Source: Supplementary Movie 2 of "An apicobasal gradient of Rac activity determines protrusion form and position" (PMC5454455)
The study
The authors image the epithelium of the notum (dorsal thorax) in living Drosophila pupae, about 12–15 h after puparium formation, and ask how polarity proteins and the GTPase Rac relate to the actin-based protrusions that epithelial cells form at different apicobasal levels.

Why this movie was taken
It is a live view of the base of cells lacking the basolateral polarity protein Lgl (lethal giant larvae); a wild-type cell was filmed separately for comparison. Mutant clones were made, and well-spaced cells in them were labelled with GFP:Moe (the actin-binding domain of Moesin fused to GFP), which marks actin filaments; the caption does not name the label, but the text describes it for these clones. Single greyscale panel: a projection of the basal 6 µm of a row of four labelled lgl mutant cells within the epithelial sheet. The caption gives about 25 s between frames; the printed clock runs from 00:00:00 to 00:05:28 over the frames supplied, so displayed frames may not each be a new time point. Scale bar 10 µm.

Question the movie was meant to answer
What do the basal protrusions of lgl mutant cells look like, and how, if at all, do they change over time?

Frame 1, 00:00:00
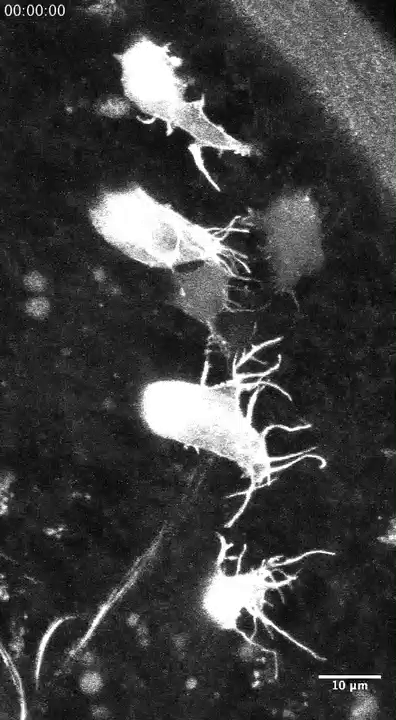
The notum is a single-layered epithelium whose cells adhere to one another apically and laterally, while their basal ends spread as actin-rich protrusions beneath neighbouring cells. In other work, Rac drives branched, Arp2/3-dependent actin that pushes out broad lamellipodial sheets, while bundled filaments form finger-like filopodia. Lgl normally helps define the basolateral domain, partly through mutual antagonism with the aPKC complex, so the experiment asks whether removing it alters the form or dynamics of protrusions at the base. GFP:Moe binds F-actin, and because only scattered cells carry it, each cell's processes stand out against unlabelled neighbours.

At this moment the four bright mutant cells have filopodia-dominated bases. Three of them bear many slender processes, some curved or branched and the longest about 10 µm or more, while the uppermost narrows into a forked extension with only short spikes elsewhere. Broad sheets are scarce, although small webs join some processes at their roots. The protrusions cluster mostly on the same side of each cell, so the base still has a planar bias, whose cause is unknown here. Dimmer cells nearby also extend fine processes. The cell bodies are saturated, hiding cortical actin. One frame cannot show whether these filopodia are growing, retracting or stable, nor how they differ from wild type.

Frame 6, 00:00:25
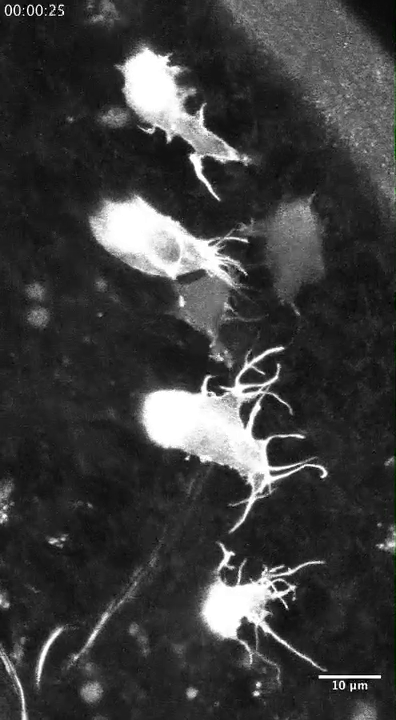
The basal filopodia are being remodelled individually while most of the array persists. The clearest change is in the third bright cell. A straight process that reached toward the narrow extension of its dim neighbour has shortened from about 5 to 3 µm and now ends as a curved stub. The dim cell's looped tip has gathered into a compact, speckled end, leaving a gap between the two. This suggests that an apparent contact was lost. Retraction probably reflects actin disassembly at the tip or rearward flow of the bundle outpacing polymerisation, although bending out of the imaged 6 µm could exaggerate the shortening.

The same cell's branched and hooked filopodia largely keep their forms, as does the lowest cell's long process, while that cell's finer processes shift and its other long one looks slightly shorter. No broad sheet has replaced the filopodia. A single interval cannot show whether loss of Lgl alters their lifetime.

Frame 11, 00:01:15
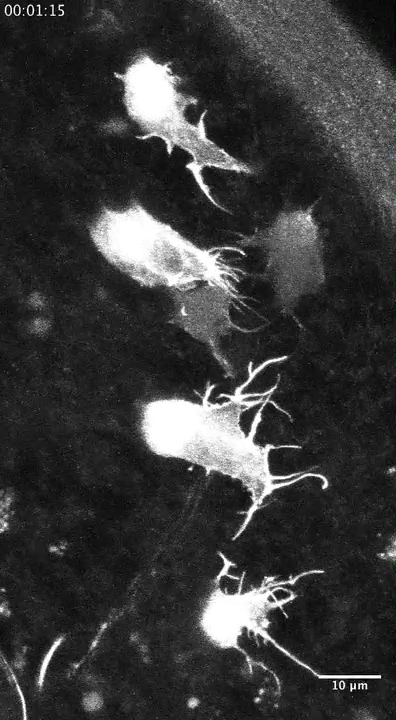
The mutant cells keep extending and reshaping individual filopodia rather than replacing the whole array. The second bright cell sends fine filopodia farther past its dim neighbour. By now they seem to meet that neighbour's side process, which has bowed outward to form a near-loop, although the projection cannot separate touching from overlap. The bright cell's lower margin has also spread into much of the slit between the two cells, so local sheet-like spreading may still occur without Lgl.

The dim cell's ragged tail has become a slender, tapered process with little net advance, perhaps as loose actin was bundled or cleared. The gap to the third cell remains. That cell's shortened stub has not regained its reach, but it is beginning to fork, and a new short spike has emerged beside it, so the site stays active after its retraction. The uppermost cell's fork has lengthened by about 2 µm and curved, probably through tip polymerisation outpacing rearward flow. The third and lowest cells' major processes persist, so many filopodia last at least 75 s.

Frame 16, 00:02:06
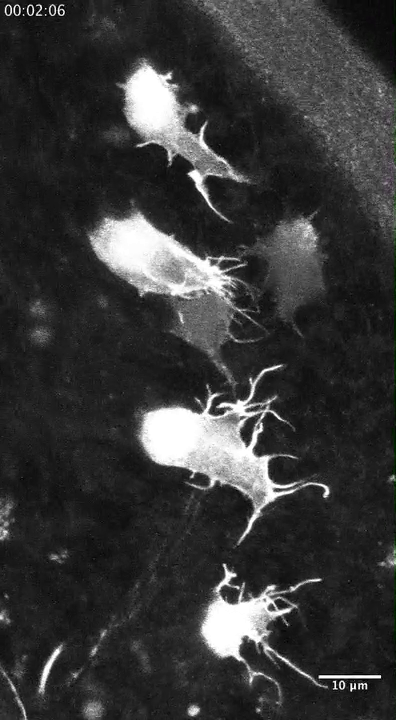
The third mutant cell initiates a filopodium on its lower flank, where it previously bore only stubs. Within about 50 s one small spike lengthens to roughly 5 µm and bends back toward the cell body, ending as a hook beneath the margin. Such slender growth probably reflects formin- or Ena-driven elongation of bundled filaments, while the bend could come from an obstacle, local adhesion or bundle buckling; the movie cannot distinguish these. Without Lgl, this cell can therefore still start new protrusions, even away from its main protrusive side. On the opposite flank its earlier stub sends up a fine branch that gains about 1 µm.

The same cell loses processes too. A slender one crossing the root of its straight lower process disappears, and a filopodium running beside the long hook fades at its tip, through disassembly or movement out of the imaged depth. Elsewhere the second cell's filopodia swing at their tips but still converge on the dim neighbour's side process, whose end has become fainter. The lowest cell rearranges its short looped processes but keeps its long one. The third cell's hook and the uppermost cell's fork persist, so rapid turnover of small filopodia coexists with major processes lasting at least two minutes. No broad sheet has emerged.

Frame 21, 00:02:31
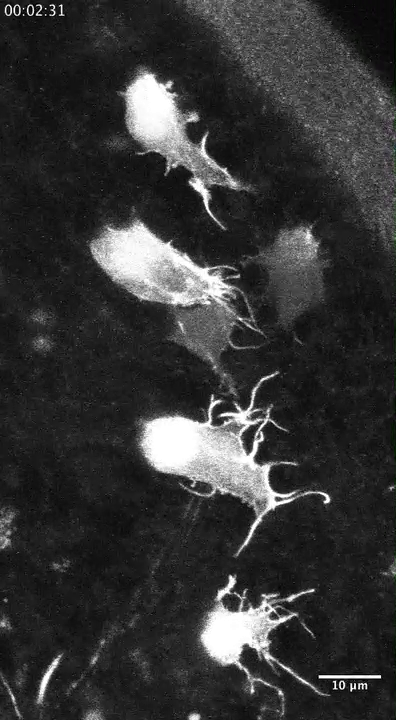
The mutant cells are extending selected filopodia while holding most of the others. The third cell's new lower-flank filopodium keeps elongating: its free end advances about 1.5-2 µm along the cell margin, opening the hook into a shallow arc. Polymerisation probably still outpaces rearward flow, while close apposition or adhesion may steer the tip along the flank. The same cell's hooked filopodium and straight lower process barely change, so the growth is local.

The lowest cell pushes one fine process a few micrometres farther outward while its upper long process loses a further 1.3 µm or so, and its looped process becomes more angular. One of the second cell's filopodia lengthens and thickens into a bowed strand. Another swings about 1.5 µm clear of the dim neighbour's side process and then converges on it again within the interval, so the two are not firmly joined; they may meet repeatedly or simply cross in projection. The field shifts as a whole, so this is not cell migration. No broad lamellipodium appears.

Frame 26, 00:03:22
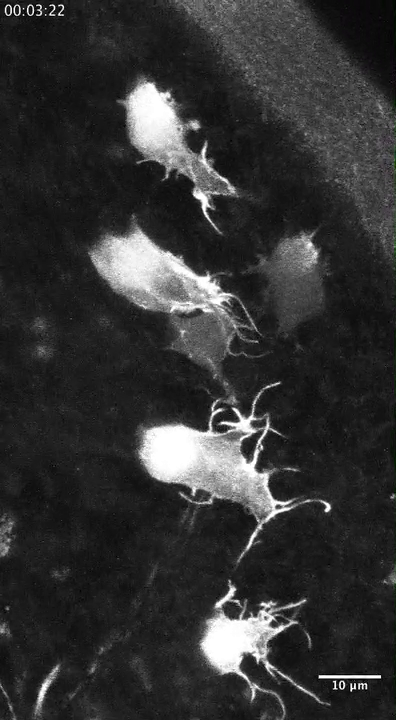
The mutant cells now lose or shorten several filopodia while bending others. The second cell loses one of the two short filopodia on the side facing its other dim neighbour, a process about 3 µm long, and the remaining one fades. Its longer filopodia sweep together alongside the dim neighbour below. In the lowest cell, the upper long process shortens by about 1 µm, another curves downward, and the angular looped process smooths out. The uppermost cell's fork also draws back by about 1 µm and carries a side spur. Disassembly or rearward flow probably outpaces tip assembly in these processes, although fading could include movement out of focus.

The third cell's lower-flank filopodium stops lengthening and holds as an arc, so its growth burst was probably brief. On the opposite flank, the upright branch of the former stub curls into an arch near the dim neighbour's tail. Motor-driven flow, bundle buckling or changing attachments could all produce such bending. The same cell's straight lower process becomes fainter and more kinked toward its tip.

A dark slit reopens between the second cell and its dim neighbour, so any sheet-like spreading there was local and transient. The third cell's long hook persists beyond three minutes, again without a broad lamellipodium.

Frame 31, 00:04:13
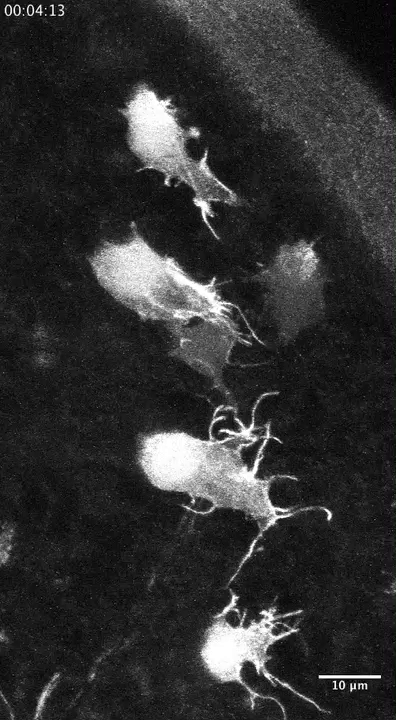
The third mutant cell is extending its straight lower process again. Over about 50 s the tip advances steadily by roughly 2-3 µm and nearly closes the gap to the lowest cell's upper process, although the projection cannot show whether they touch. Tip polymerisation probably regained the advantage over rearward flow, so the earlier fading did not commit this process to retraction. The cell's lower-flank filopodium bows outward and its free end draws back by nearly 1 µm, so it changes shape without growing.

The lowest cell's downward-curving outer filopodium fades, while its two long lower processes persist. The dim neighbour's side process straightens without clearly reaching farther. Inside that cell's basal footprint, a compact bright actin patch that has been there since the start, and had already stretched into a short bar, opens into a hook. It could be a local ruffle or actin around an internal compartment; one projection cannot decide. The second cell puts out a short new spike near the place where it had just lost a filopodium. Growth and loss thus occur together, suggesting control at individual filopodia rather than a cell-wide switch. Still no broad lamellipodium forms.

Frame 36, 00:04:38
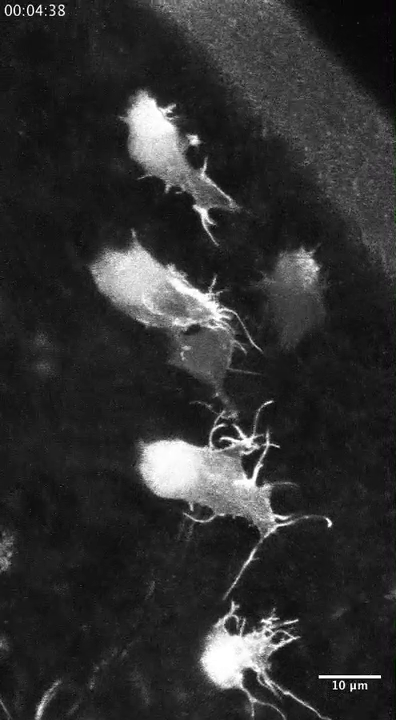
The second mutant cell throws out a short-lived, club-tipped filopodium. The small spike on its protrusive side lengthens from about 1 to 3 µm, with a swollen, actin-rich end, and is already thinner and slightly shorter by the end of the interval. Such speed fits a brief burst of tip assembly; what fills the swollen tip is not known. Without Lgl, this cell can therefore still start and begin to lose a filopodium in well under a minute, next to processes that last for minutes.

The third cell's straight lower process slows, gaining only about 0.7 µm, and passes beside the lowest cell's upper process rather than ending on it. The two show no stable end-to-end attachment, although a brief touch remains possible. Tip assembly and rearward flow are probably nearer balance; the lower-flank filopodium still holds its arc.

The dim neighbour's side process falls back by roughly 1-2 µm, while its actin hook closes into a small ring and then opens again. The outer of the third cell's upper-flank arches becomes fainter and straighter, through actin loss or movement out of the imaged depth. The second cell's longest filopodium and the third cell's long hook persist, and the uppermost cell's fork remains but shorter, still without a broad lamellipodium.

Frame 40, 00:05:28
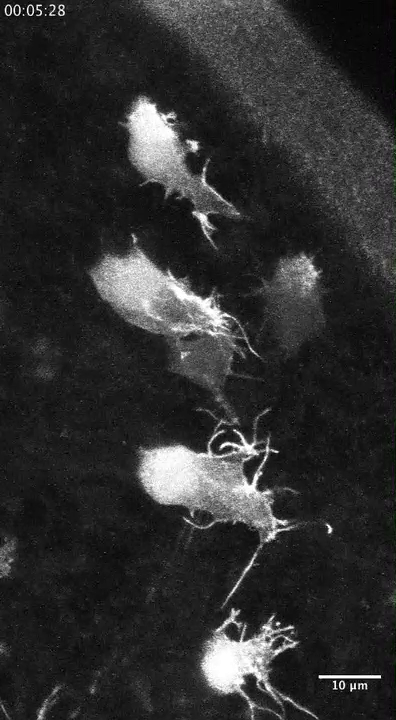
The mutant cells keep making small local gains and losses on a largely retained set of filopodia. The second cell's club-tipped filopodium withdraws by about 1 µm and its swollen tip is gone, so it rose and largely fell within roughly a minute and a half. The uppermost cell's upright spike beside its extension gains a little under 1 µm. Local shifts between tip assembly and actin loss or rearward flow could produce both.

The third cell's straight lower process creeps on by about 0.5 µm, consistent with the near-balance suggested earlier. Its long hook keeps a bright tip, but part of the shaft fades. Because the tip stays in place, thinning of the actin bundle or movement out of the imaged depth is more likely than retraction. The same cell's inner upper-flank arch and its lower-flank arc keep their shapes.

Over the whole movie, several outward processes end shorter: the lowest cell's upper long one has lost about 7 µm, in small steps, and the uppermost cell's fork has shrunk to less than two thirds of its peak length. These cells without Lgl thus remain filopodial and selectively dynamic, with only limited sheet-like spreading. This movie alone cannot attribute that pattern to Lgl loss; that needs the wild-type comparison.

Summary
In the pupal notum, epithelial cells spread actin-rich protrusions beneath their neighbours. Here GFP:Moe reports F-actin at the base of four cells lacking Lgl. Filopodium length probably reflects tip polymerisation balanced against rearward flow and disassembly. At 00:00:00 the cells already bore slender, curved or branched filopodia, mostly on one side. By 00:00:25 one process of the third cell had shortened to a stub, which later forked and curled. The uppermost cell's fork grew to about 10 µm by 00:01:41, then shrank to about 6 µm. Between 00:01:15 and 00:02:31 the third cell grew a filopodium from its lower flank, which then stayed as an arc. Its straight lower process shortened, grew again by 00:04:13 and ended roughly 3 µm longer than at the start. The second cell lost a short filopodium by 00:03:22 and raised a brief, club-tipped one around 00:04:13 to 00:04:38. The lowest cell's upper long process shortened steadily by about 7 µm. The cells stayed in place within a drifting tissue, and the array persisted while individual members changed.

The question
The movie answers the question partly. Basal protrusions of these lgl mutant cells are mainly filopodia, several about 10 µm long, often bent or branched; sheets are limited to small webs and brief local spreading (00:01:15). Individual filopodia grow, shorten, bend and arise anew, some within a minute or so, while others such as the third cell's long hook keep their tips in place throughout. Such persistence need not be abnormal: a mean filopodium lifetime of about 500 s is reported for notum epithelium (PMC3104346). Several processes lose net reach, although dimming or focus drift could contribute to fading. In the separate wild-type movie, one cell bears broad, frilled actin-rich lobes as well as filopodia, whereas a dlg mutant cell is filopodia-dominated like these. That suggests loss of the basolateral proteins reduces sheets rather than stopping filopodial dynamics, but one cell per comparison cannot establish it, and the movie does not test Rac. Rates and lifetimes here rest on the printed clock; successive frames differ even when they share a stamp, so the true interval is uncertain.

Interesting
First, all four cells protrude mainly toward the same side throughout, although the third can start a filopodium elsewhere. A tissue-wide planar cue may survive Lgl loss. I am confident of the shared bias in this row, not its cause; map protrusion angles across many clones, with and without planar polarity genes.

Second, the third cell's upper-flank filopodia bend into arches by about 00:03:22; the inner one remains curled at 00:05:28, while the outer one thins and straightens by 00:04:38. In other cells, twist generated in the actin shaft can buckle and coil filopodia (PMC8960877); anchored tips or rearward flow could also explain it. The curling is clear, the mechanism a guess; track actin speckles in 3D and perturb myosins.

Third, the third cell's lower process approaches and then passes the lowest cell's upper process (00:04:13 to 00:05:28) without visible stable attachment. Notum filopodia are thought to carry intermittent Delta-Notch signals between non-neighbouring cells (PMC3104346), though Notch activation along them had not been shown directly (PMC10511103). Proximity is clear, contact uncertain; label the two membranes differently, image in 3D and add a Notch reporter.

